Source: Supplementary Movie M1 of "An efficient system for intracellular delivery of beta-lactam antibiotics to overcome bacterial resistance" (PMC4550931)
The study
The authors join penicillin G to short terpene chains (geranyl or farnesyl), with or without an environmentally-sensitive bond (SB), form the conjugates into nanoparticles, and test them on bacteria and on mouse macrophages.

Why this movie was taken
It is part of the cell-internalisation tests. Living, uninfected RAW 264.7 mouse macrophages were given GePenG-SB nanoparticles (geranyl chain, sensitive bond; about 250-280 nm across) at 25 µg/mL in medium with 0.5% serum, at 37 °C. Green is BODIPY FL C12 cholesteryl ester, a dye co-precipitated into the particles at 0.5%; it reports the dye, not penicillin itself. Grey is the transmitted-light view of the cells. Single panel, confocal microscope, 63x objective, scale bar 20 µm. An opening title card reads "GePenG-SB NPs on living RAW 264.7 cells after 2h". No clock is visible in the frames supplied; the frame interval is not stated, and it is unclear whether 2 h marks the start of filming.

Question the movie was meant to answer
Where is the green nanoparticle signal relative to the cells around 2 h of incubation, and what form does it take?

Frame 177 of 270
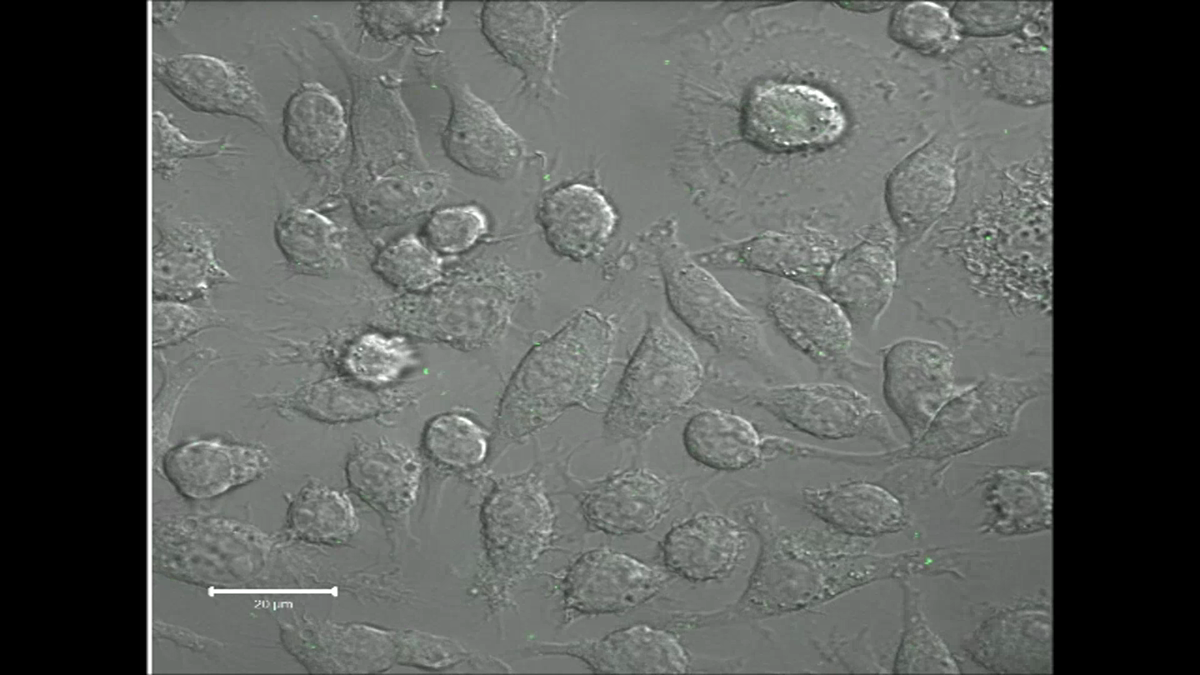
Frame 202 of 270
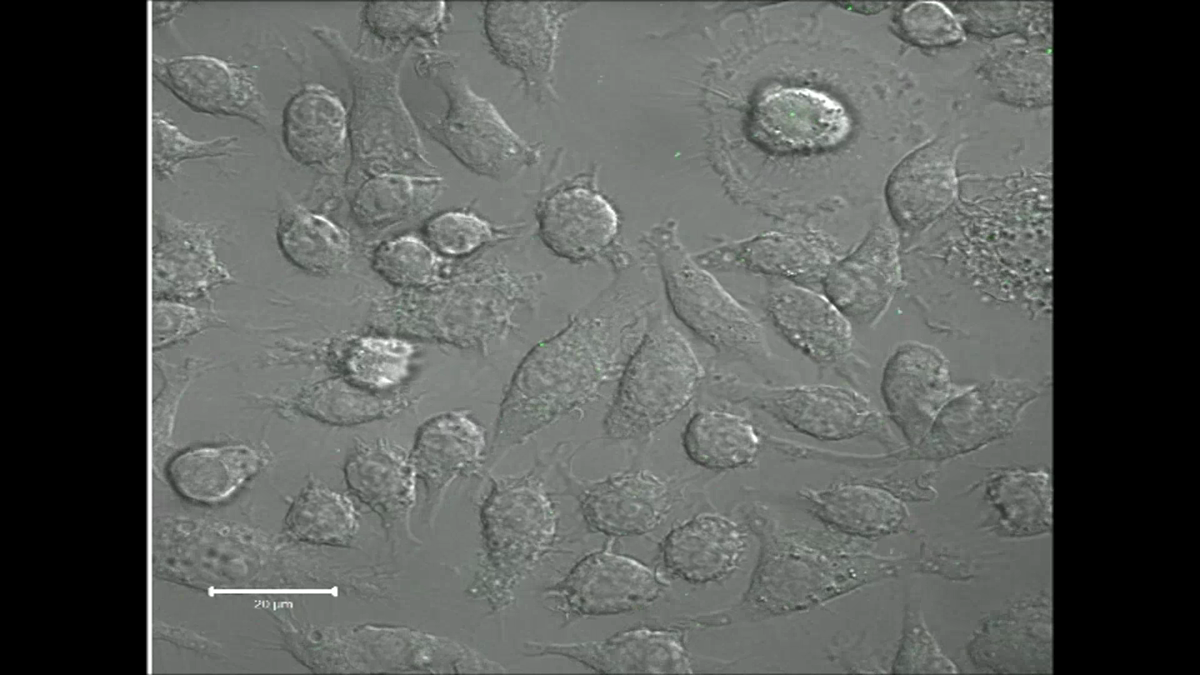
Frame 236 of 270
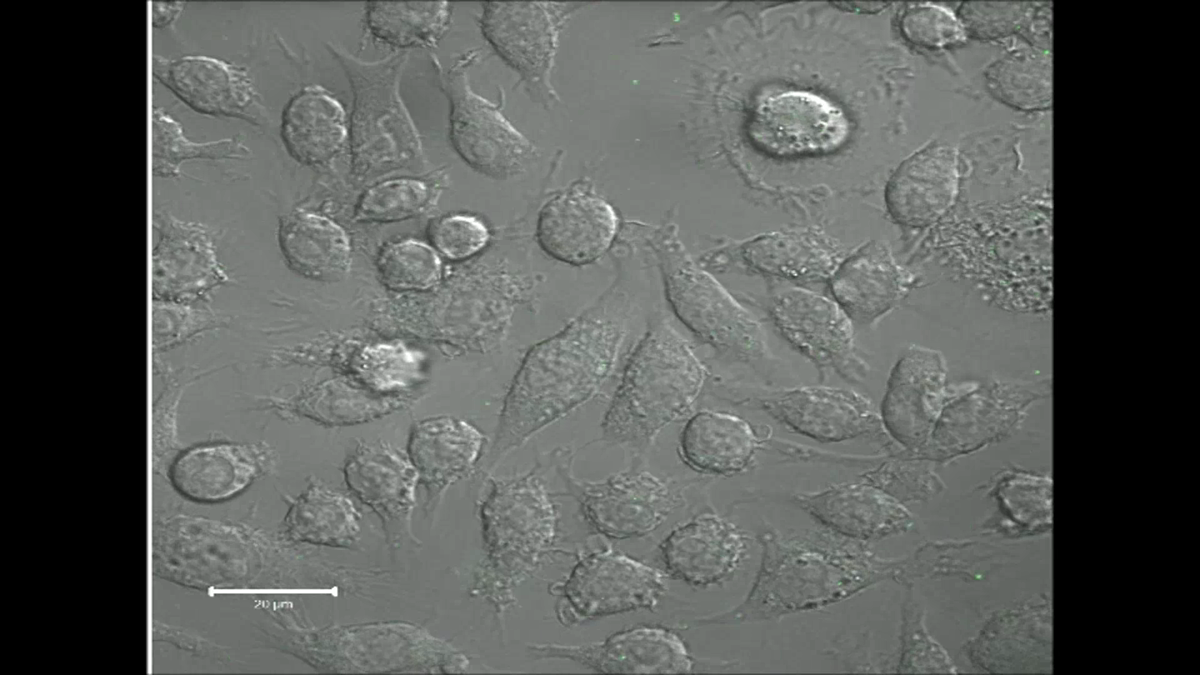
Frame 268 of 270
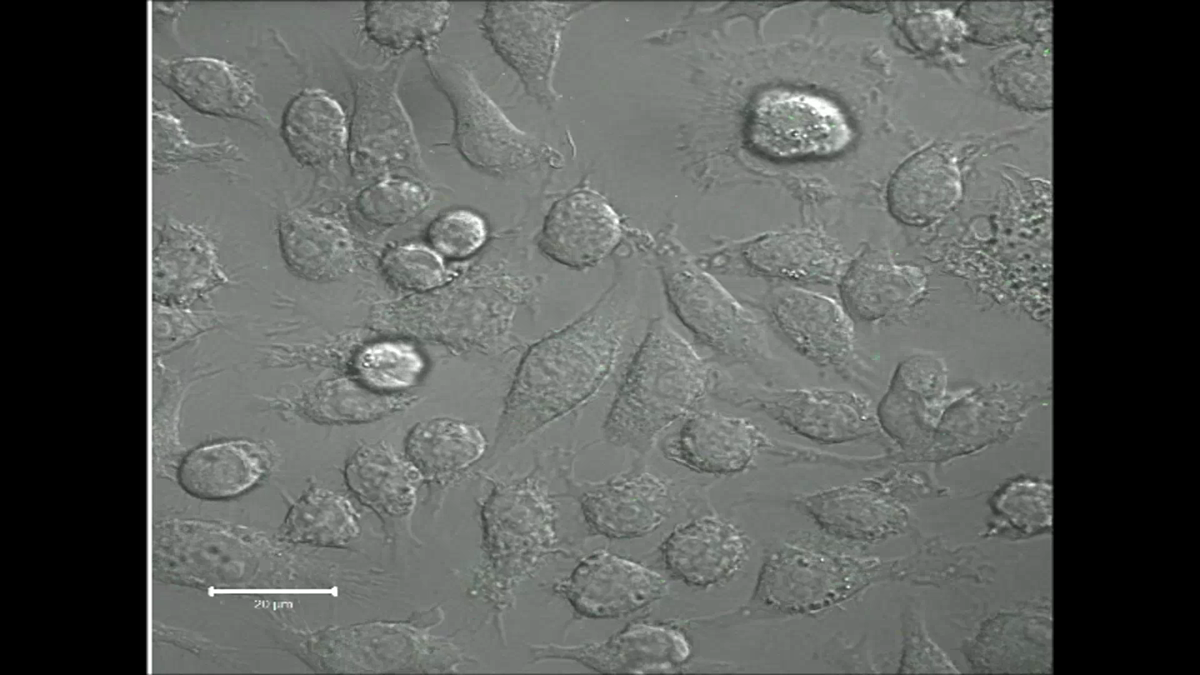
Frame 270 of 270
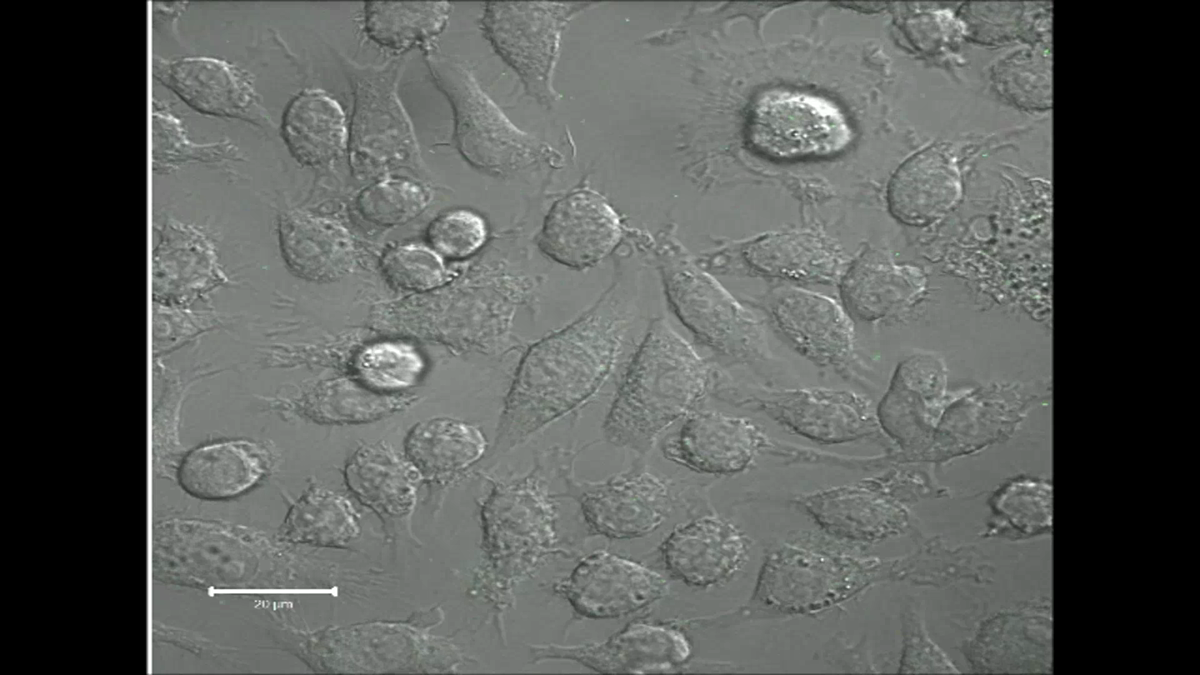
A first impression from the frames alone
Cells lose visible dye without gaining fresh bright dots, although bright particles keep passing. Seen: cell-held dots and the domed cell's haze fade from about frame 150. Bright free particles still appear between cells late on (for example frames 231, 254 and 262). Inference: bleaching explains fading of held dye, but continuing efficient capture should add new, unbleached dots, and none clearly accumulate. Capture may be rare over the filmed period, particles may bounce off, illumination may depress uptake, or the recording may be short. The companion 5 h movie reportedly shows many more cell-associated dots, so capture during filming and capture in the incubator may differ.

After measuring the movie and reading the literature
New particles do stick as older dye fades
In one film of macrophages given glowing drug particles, most of the dye they already held fades, yet about 11 fresh bright dots (about 2 expected by chance) appear and stay on or in cells later in the film, so the suggestion that no new dots are gained does not hold.

The first reader proposed that these macrophages lose visible dye during filming without gaining fresh bright dots, so that capture may be rare or light-depressed. Three tests that would settle cause cannot be run: a laser-off field, a known frame interval and z-stacks. What can be tested is whether new held dots appear, and they do.

Requiring no earlier signal nearby and persistence across two independently coded key frames, 20 new bright dots arise. I rely on the 11 from frame 146 onward, against 2.3 by chance and never more than 6 in 100 shuffles; the test recovers 160 of 180 synthetic dots. By eye all 11 sit on or at the edges of cells. Examples are a dot held at a cell edge from frame 176 to 227 and one in the ruffled cell from 194 to the end. Up to three lie in or at the rim of the domed cell and may be rearranged dye, and any single dot may have risen into focus. M2 shows 8 new dots against 1.1 by chance; M4 is too crowded and M3 too short.

The fading is real. Of 30 early dots followed long enough, 28 dim, with a median constant near 31 acquisitions; a looser cohort of 68 gives 17. Transmitted-light sharpness and position barely change. All three comparable movies fade, including FaPenG ones. Bleaching is the simplest cause but is inferred. Against a uniform account, only 7 of the 11 late dots dim; four hold or brighten.

Free bright particles continue, but isolated spots over smooth background fall from 8.0 to 4.2 per key frame and dim by about a fifth. Falling supply or detection could therefore account for some of the decline in new dots, 9, 6, 4, 1 by period, that might otherwise suggest light-depressed uptake.

An excess of about 0.2 new dots per acquisition with decay over 17-31 acquisitions would sustain about 3.5-6.5 visible dots, close to the 3-6 seen late. No net build-up is therefore expected even while capture continues. Flow cytometry in the paper agrees: GePenG-SB signal only about doubles from 2 to 6 h (Fig. 3A).

The passages read mention neither bleaching nor capture counts; Fig. S7 shows dots in cells at 2 h. The nearest opened paper saw no entry of 200 nm particles into HEp-2 cells over 30 min. For this movie, 'no fresh dots' is refuted; what remains is ordinary fading over slow uptake.

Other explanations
(1) Capture stops or particles always bounce off: contradicted by 11 late held dots against 2.3 by chance; about 3%. (2) Laser light depresses uptake: new-dot excess over chance falls about 5.7, 4.5, 3.4, 0.8, for which the light could contribute; but isolated free spots also halve, early counts are contaminated and the last bin is truncated. Untested; about 15% that it contributes. (3) Focus drift removes dots: transmitted-light sharpness 4.64 to 4.46 and drift at most 0.4 px per 12 frames argue against; about 10% as main cause of fading. (4) Particle breakdown, dye spreading or export: the paper argues unravelling of GePenG-SB by 5 h, but diffuse haze fades too and FaPenG movies also fade; about 10% as main cause. (5) Compression ghosts: many raw tracks end at key-frame boundaries; new dots had to span two. (6) New dots are older dots moving into the focal plane: cannot be excluded for any single dot and would explain those that brighten; about 20% that it accounts for most of the late excess.

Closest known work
Nearest opened: PMC3637372 (passages): live confocal imaging of polystyrene particles on HEp-2 cells; small ones enter in seconds, while 200 nm ones did not enter during 30 min. Same: little uptake of particles near this size while filming. Differs: other cell, other particle, no bleaching-versus-capture balance. PMC4550931 (source, opened passages): same particles, bulk uptake in Fig. 3A. PMC3532368 (opened, passages): a different BODIPY sterol; authors say one-photon confocal excitation makes photobleaching along the optical axis more likely than two-photon. PMC11567556 (not opened, abstract only): phototoxicity in live organoid imaging. What is left as new: nothing of biological substance, only the count of 11 late held dots in M1.

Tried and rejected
Went against my reading: 4 of 11 late dots do not dim; free spots fall from 8.0 to 4.2 per key frame, so my first statement that they stay nearly as numerous was wrong and is withdrawn; the 16.9-acquisition constant overstates fading compared with 30.7 for dots truly followed. In the first half the whole-movie shuffle null is high (5.7 mean, 9 max against 20 events), so I rest the case on frames 146 onward. Rejected: tracks without key-frame control (ghosts); the exponential fit to the dome haze (nearly linear); the M4 birth test (null 25.6 exceeds 13). Not run: rate per minute. Six searches gave no direct match for light-suppressed particle capture.

